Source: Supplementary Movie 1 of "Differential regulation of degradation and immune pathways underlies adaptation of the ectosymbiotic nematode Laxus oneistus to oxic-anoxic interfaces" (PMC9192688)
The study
L. oneistus lives in shallow-water sand where oxygenated and oxygen-free layers meet, and its surface is coated by a sulfur-oxidizing bacterial symbiont. The authors collected worms in Belize, incubated them in seawater with different amounts of oxygen, with or without added sulfide, and compared gene expression, proteins and lipids. They also filmed batches of worms.

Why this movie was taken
It records a batch of 50 worms after 6 days in anoxic seawater; other movies show batches at the start, after 24 h in anoxic sulfidic water and after 24 h in oxic water. Only some of the batch is in view. The worms are whole animals, pale on a dark background, in a single panel with no fluorescent marker mentioned. The legend does not say whether sulfide was added here. No scale bar, clock or frame interval is given, and many frames in the file are repeats. The file was matched to its legend by movie number and file order.

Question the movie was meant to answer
What are the worms' behaviour and appearance after 6 days without oxygen?

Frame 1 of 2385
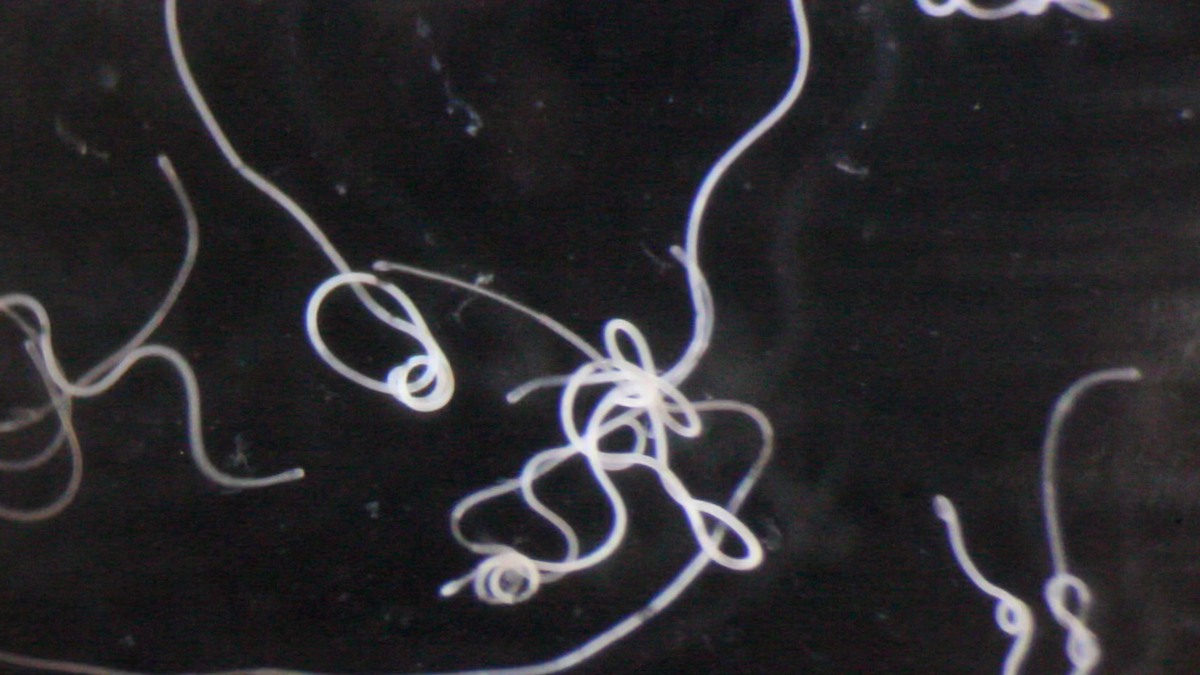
Each worm is a muscular tube carrying a second organism on its skin. Longitudinal body-wall muscles, working against pressurised body fluid and an elastic cuticle, bend the animal so it can glide between sand grains. From other work, the symbiont, *Candidatus* Thiosymbion oneisti, forms a tightly ordered single layer over most of the cuticle but leaves an anterior stretch bare, up to about a tenth of body length in males [PMC3294214], and its stored sulfur probably helps make the worm white. By migrating between sand layers, the host probably gives the bacteria access to sulfide and to oxygen or other electron acceptors. Six days without oxygen tests whether the animal, which normally respires aerobically, can still power its muscles and nerves, and whether the partnership persists.

At this point the worms keep smooth, unbroken outlines and hold tight coils and loops; several are knotted together in a central cluster, while others lie extended. I see no obvious collapse or disintegration. Much of the body surface is still bright, consistent with a retained coat, but some stretches and ends are greyer. These could be naturally bare anterior regions, sulfur-depleted or thinner coat, or simply parts out of focus. Coiling itself is no sign of distress: once out of the sand, this species is known to seek touch by curling around itself or its neighbours, leaving the anterior end protruding [PMC3294214]. A single frame cannot show whether these coils are actively held, so only movement in later frames can tell.

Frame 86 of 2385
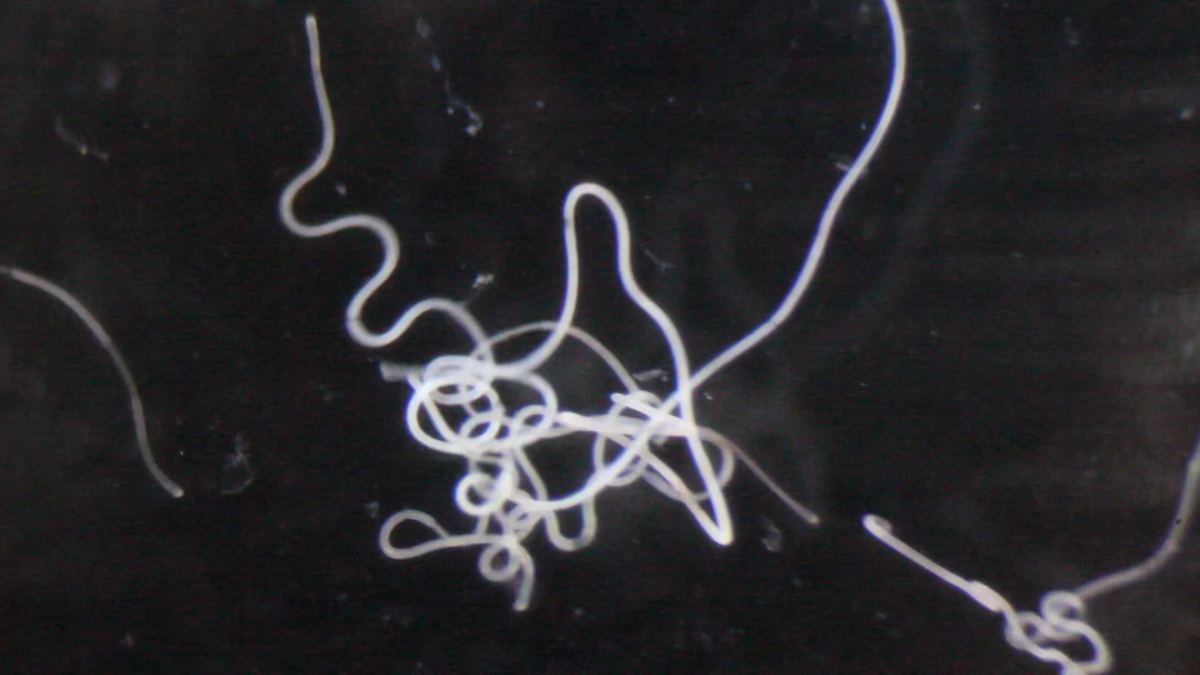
The worms are alive and still powering coordinated movement after six days without oxygen, which settles the question left open by their coiled postures. In the central knot, one worm opens a small loop into a tall bend, while a free end sweeps across to the neighbouring coil. Another worm gathers into tight coils and joins the knot from below, and the two worms at the side draw together. They move in different directions and at different times while nearby debris stays put, so a current is an unlikely cause, though entangled worms may drag one another.

Such local bending needs one side's muscle to shorten while the other relaxes, so motor nerves and muscle probably still have ATP. Other nematodes make it anaerobically by glycolysis and fumarate reduction; the pathway here is not visible. One coil holds its shape before shifting late, so activity is uneven. Clumping could be attraction or simple entanglement.

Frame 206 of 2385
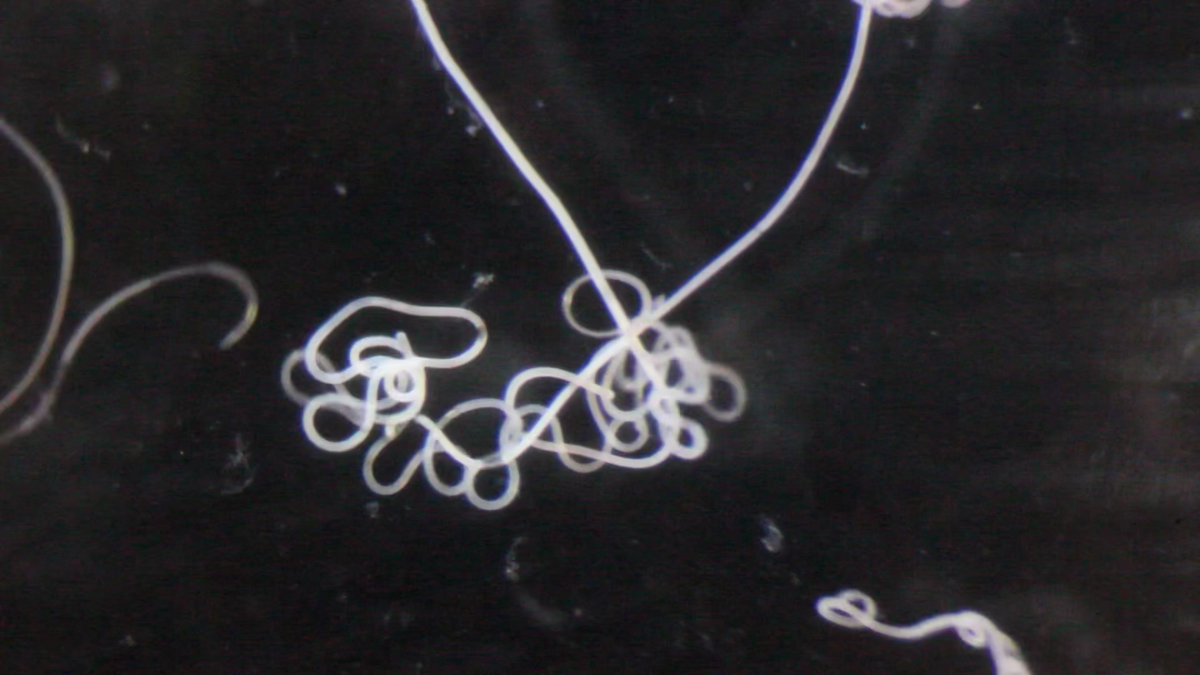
The worms are using their muscles to change posture over and over, so movement after six days of anoxia is sustained, not a brief twitch. The tall bend in the knot unfolds, and its free end reaches out beyond the field. The wavy worm beside it does the opposite, winding into tight loops, and another end stretches out below and then draws back in. Neighbours extending and coiling together suggests each animal's nerve cord is still patterning contraction locally. Straightening may need less muscle work, because fluid pressure and the elastic cuticle can help a relaxed body recoil.

The knot then spreads into two coiled groups joined by a stretch of body, so the worms can slide past each other. That favours loose entanglement over fixed adhesion, though mutual attraction remains possible. Activity stays uneven: the long worm on the far side keeps nearly the same curve. The coiling bodies remain bright and unbroken, consistent with a retained coat, while the worms off to the side look greyer, perhaps from focus.

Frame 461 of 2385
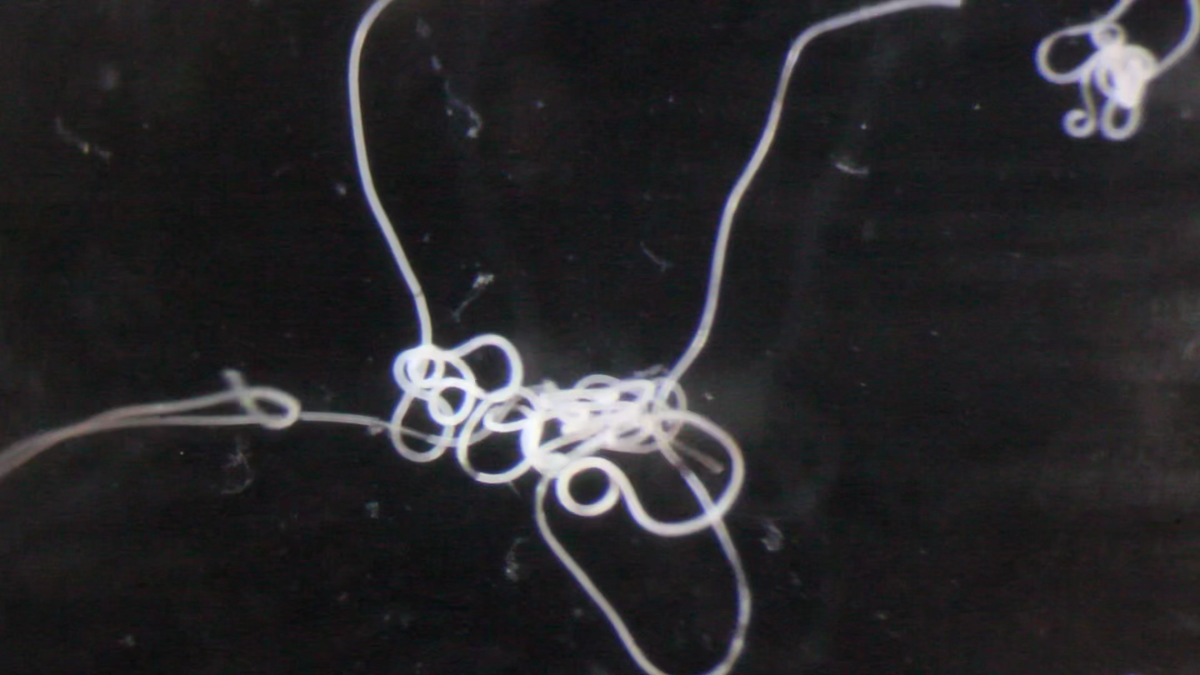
The worms keep part of the body coiled in the knot while the rest reaches out and sweeps, so one animal can apparently hold different muscle states along its length. The two raised stretches bend into broad loops, several bodies straighten alongside each other, and free ends probe outward before the two coiled groups draw back into one compact tangle. This looks like searching from an anchored body, the usual posture of this species out of the sand, in which the anterior end is left protruding [PMC3294214]; the ends here are therefore probably heads, though I cannot identify them directly. Re-gathering after such vigorous movement fits touch-seeking, but snagged bodies pulling one another would look similar.

The raised far-side worm that I had called nearly still now buckles into loops and shallow waves; its earlier stillness was a pause, not failed muscle. The greyer worms off to the side keep sweeping and crossing, and end up stretched alongside each other toward the knot. A separate coiled worm or group also moves into view beyond the raised stretch.

Most surfaces stay bright, but close views show short dark breaks on a few bodies, so "unbroken" was too strong for the coat. These may be local symbiont gaps, or shading; some greyer tips could be naturally bare anterior ends.

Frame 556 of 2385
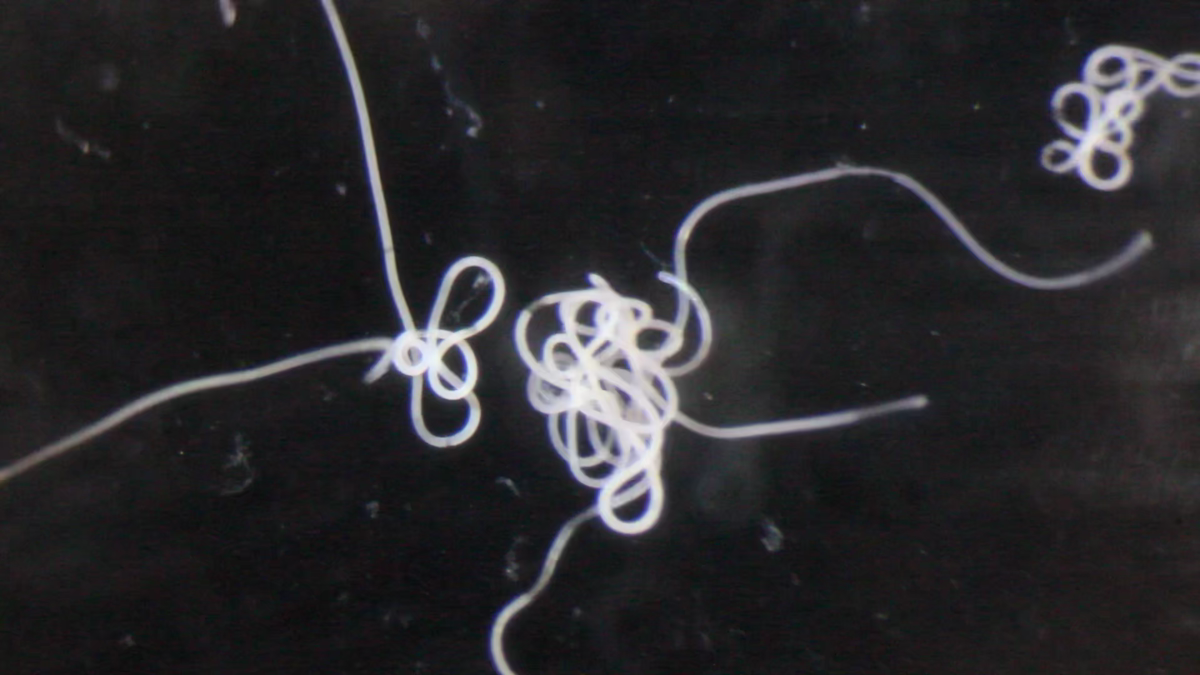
The worms separate without outside help, so the knot is a loose, reversible gathering rather than bodies bonded together. The larger group slides and rotates away from the smaller coil until a clear gap opens between them. That weakens the case for strong mutual attraction, although one side worm, after folding back, stretches until its end meets the small coil again.

The small coil, apparently one animal, keeps nearly the same three loops throughout while its free stretch hooks over, reaches sideways and straightens. This strengthens the idea of regional control: probably sustained muscle tone, or passive interlocking, holds the coil while motor circuits bend the rest. The raised worm on the other side forms several short bends that open into broad waves, again pointing to local, alternating contraction.

A short dark break on the small coil's free stretch stays with the body as it moves, making shading less likely. It could be a symbiont gap or a feature of the worm itself.

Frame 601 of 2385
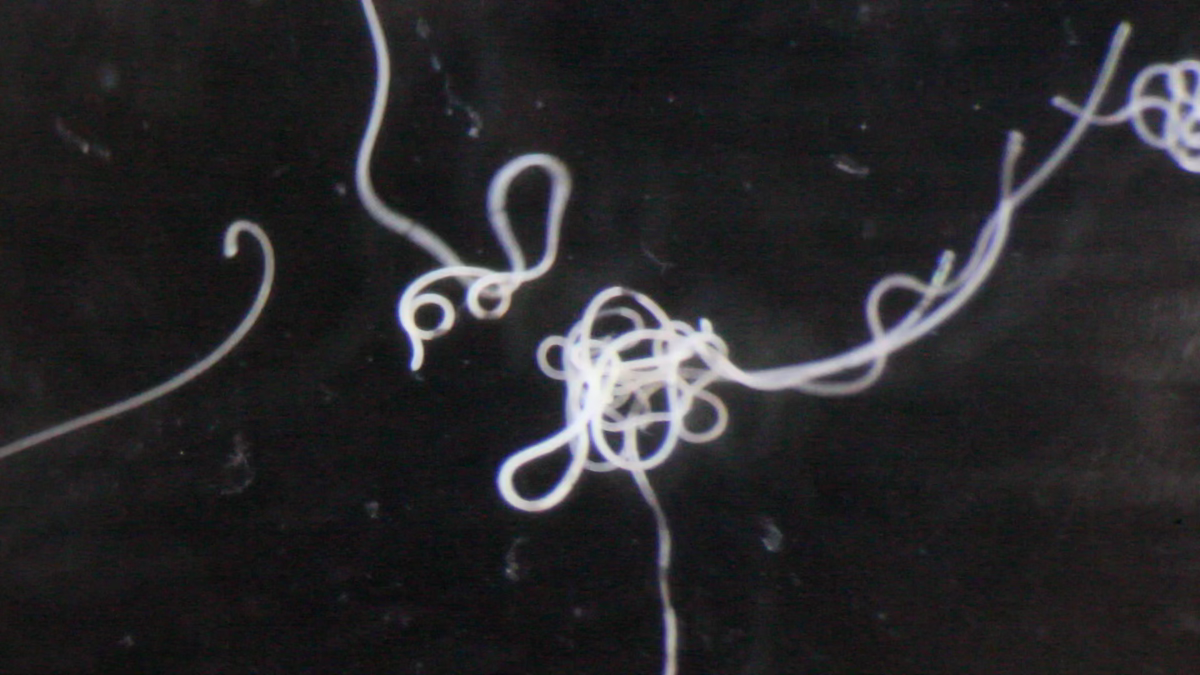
The worms switch from holding coils to extending, and several now reach in the same direction. Two ends lengthen steadily out of the large knot while the raised worm's broad waves flatten and swing down beside them, so the three bodies end up overlapping as a loose bundle toward the far coil. One may be following another by touch, but emerging from the same exit in the tangle could align them too.

The small coil first gathers into a compact stack, then loosens: its loops pull apart and one opens widely, yet a tight ring persists near the free tip. Its earlier shape was therefore a temporary hold, not locked muscle, and relaxation differs along one body. The worm that had touched it withdraws, folds into a hairpin, then reopens into a hook, which probably reflects strong one-sided contraction followed by release.

The dark break on the coil's free stretch persists through this bending, further weakening the shading explanation, though its cause remains unclear.

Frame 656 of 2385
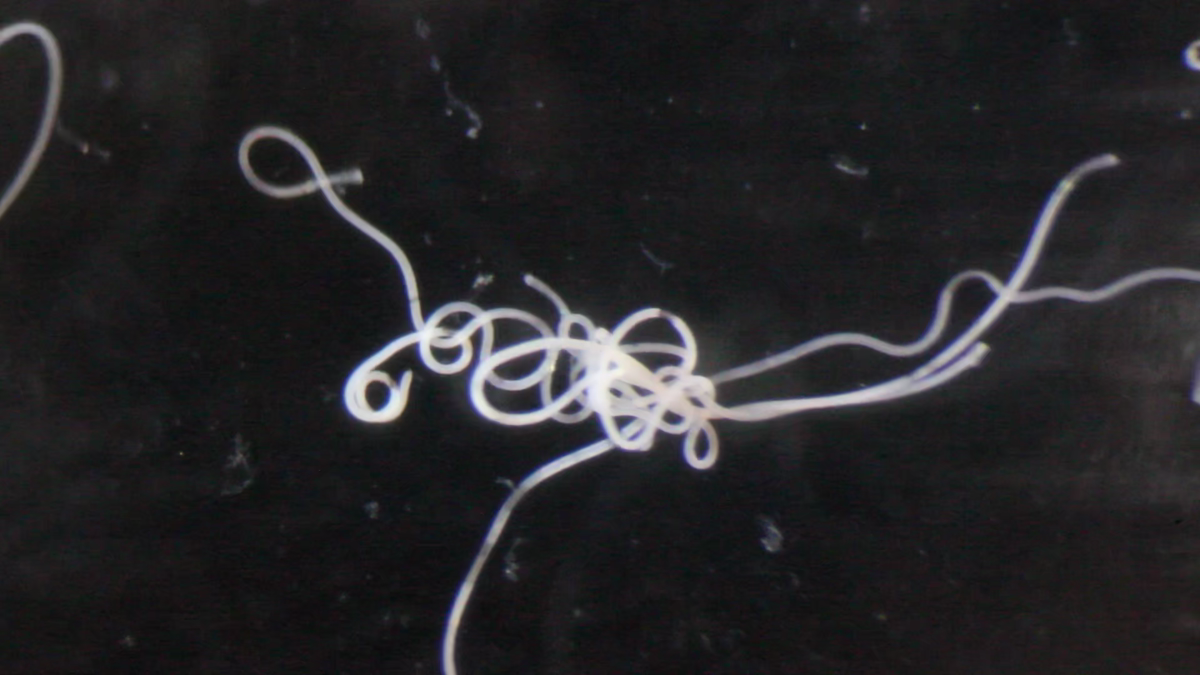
The worms re-form the cluster they had just broken up: the small coil's worm lowers its open loop until it touches the large knot by mid-interval, then the two overlap more and more. Separating and then rejoining makes mutual attraction somewhat more plausible again, but a body loop makes the contact rather than a probing tip, so chance snagging fits too. The same worm keeps its tight ring near one tip while its opposite end swings into view, hooks back and crosses over itself, again showing regional control of muscle.

The aligned bundle does not last. One worm splits off in shallow waves while its neighbours bend or draw back from the far coil, which itself moves almost out of view. This favours a shared exit from the tangle over sustained following.

The dark break by the small coil persists, and another stays on an arch of the knot, so these are probably body-fixed features, perhaps symbiont gaps.

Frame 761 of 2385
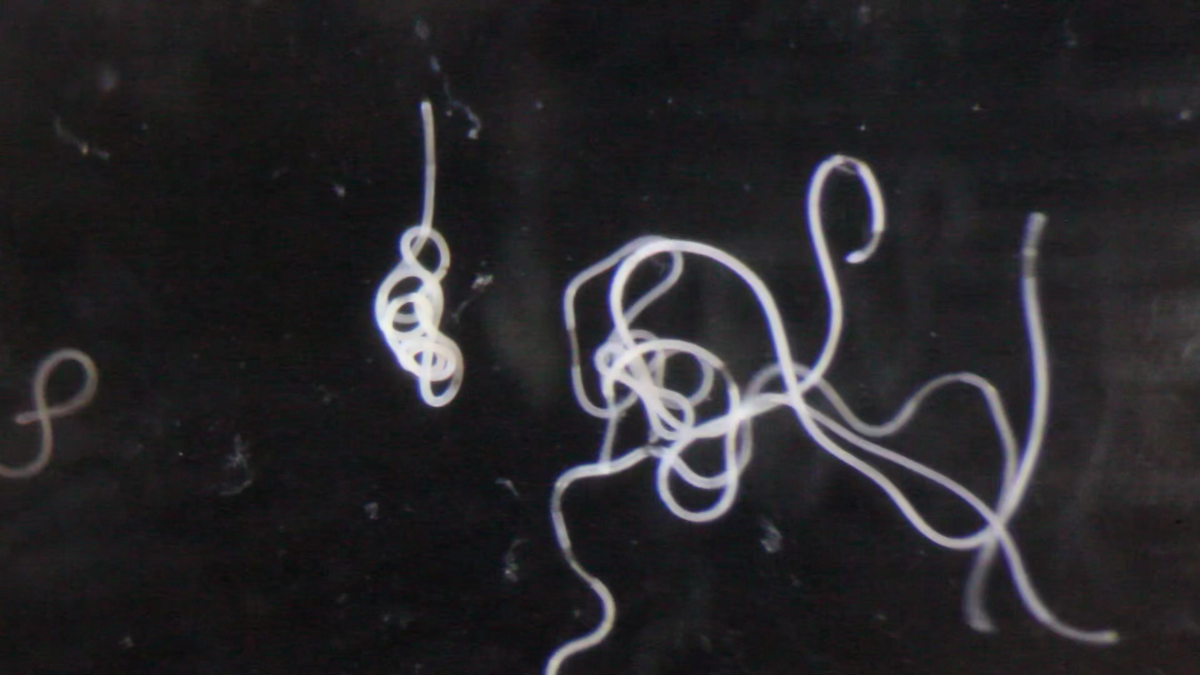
The worms part again, mainly because the small coil's worm winds itself up. It first curls its free end back toward its own body while one loop still touches the large knot. It then pulls that loop clear and tightens into a compact stack, leaving one straight end out. Their renewed contact was therefore brief. Self-coiling clearly does not need a partner, and it has a likely explanation: this species is known to seek touch out of the sand by curling around its own body or its neighbours', leaving the anterior end protruding [PMC3294214]. Its own body may therefore substitute for a neighbour, so parting from the knot does not show that contact has stopped mattering, and the straight end is probably the head.

The large knot does the opposite: it stays compressed at first, then opens into broad loops as one end rises into a hook and neighbouring ends swing apart, crossing rather than staying bundled. Coiling and uncoiling side by side argue against a single group-wide response. The worm trailing below bends, straightens and bends sharply again, so its muscles also alternate between contraction and release.

Short dark bands recur on this trailing worm in different postures, favouring body-fixed features, perhaps coat gaps.

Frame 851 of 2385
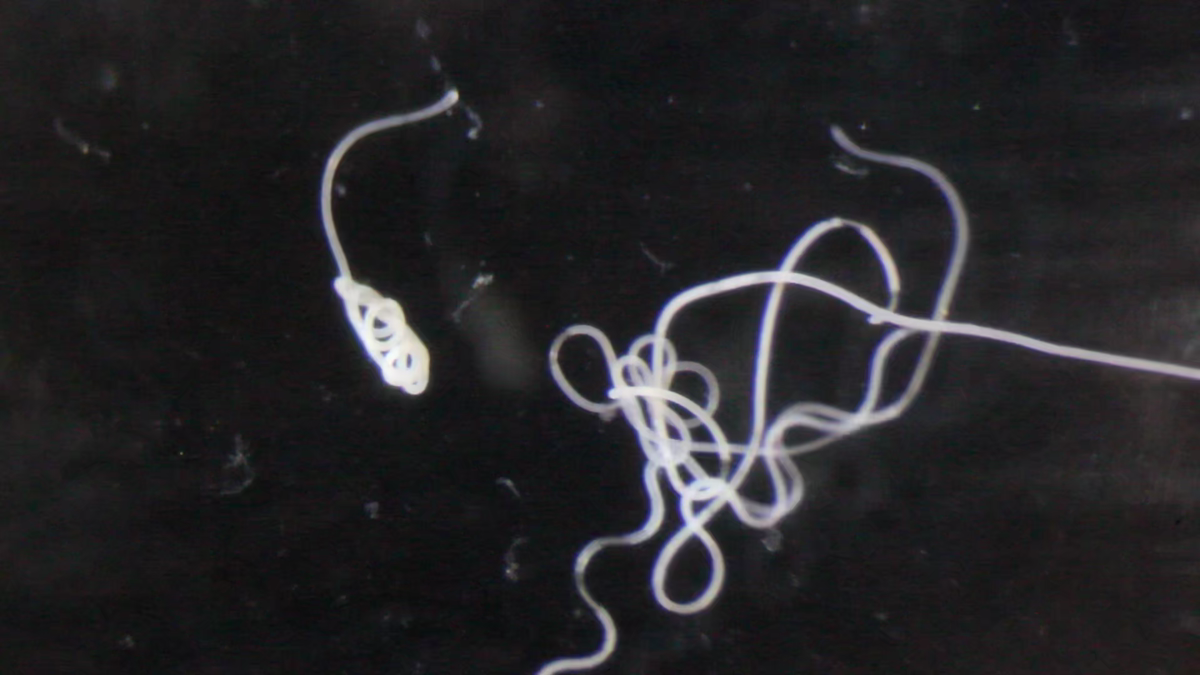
The worms use one body for two jobs at once, holding a coil at one end while exploring with the other. The separated worm winds its stack still tighter as its free end sweeps one way, hooks over and reaches back the other way. The coil swings with it but does not unwind, so sustained tone or interlocked loops probably resist the pull. It never touches the large knot again, which further weakens the case for strong mutual attraction.

In the knot, a core of small loops persists while its outer stretches rearrange. A tip slides out below, sweeps sideways and is lost among the loops again. One long body straightens out of view while others draw back into short bends. The raised hook keeps its shape for most of the interval, then broadens late. The trailing worm similarly relaxes into a smooth arc before buckling into tight waves, through renewed contraction or compression by the knot.

The dark band near the hook's tip survives these changes, again favouring a body-fixed feature.

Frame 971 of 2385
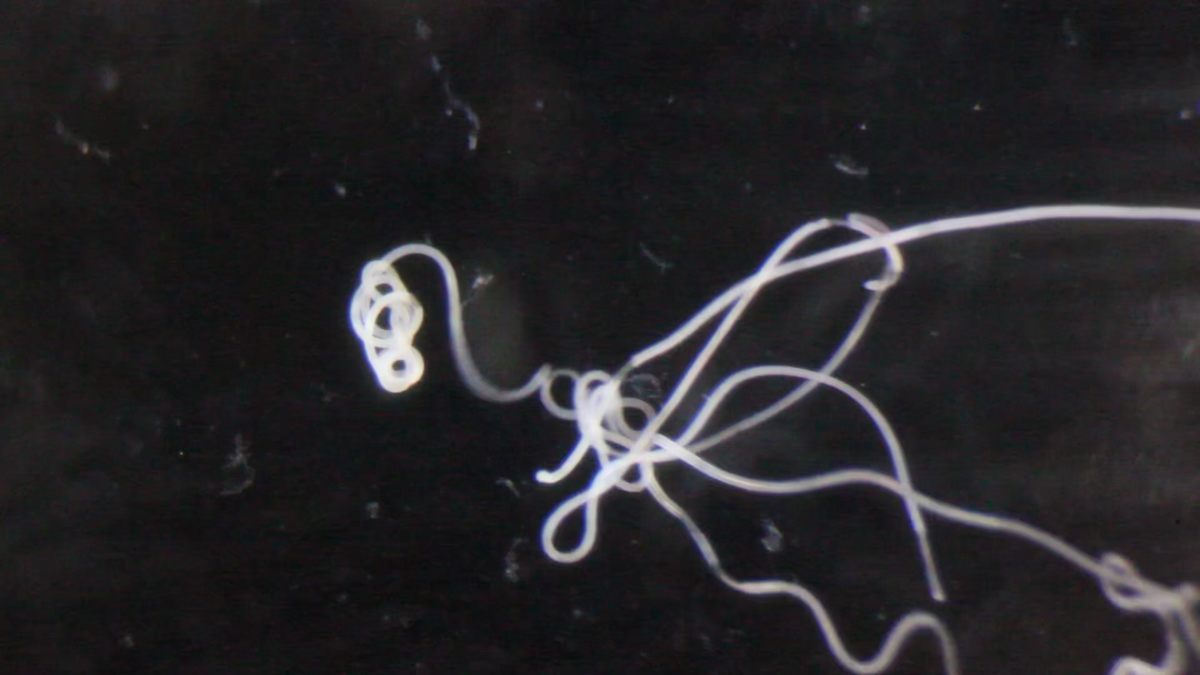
The worms regain contact, this time through a reaching free end. The isolated worm stretches its free stretch away from the knot, curls it into a ring that folds back against its own coil, then rapidly reopens and extends it to the knot's edge. Its coil stays wound throughout. My earlier doubt about attraction now looks too strong, since a tip reaching a neighbour fits tactile or chemical searching better than a snagged loop did. Still, the reach first went the other way, and the bodies may only overlap at different depths.

In the knot, the small-looped core persists while its outer stretches gather into a bundle and then fan apart, probably as separate animals extend independently. The trailing worm swings to the opposite side, and a looped body comes into view there. A long stretch now links the knot to this area, though who reached whom is unclear.

The raised hook largely holds its bend, so tone and active sweeping still coexist without oxygen.

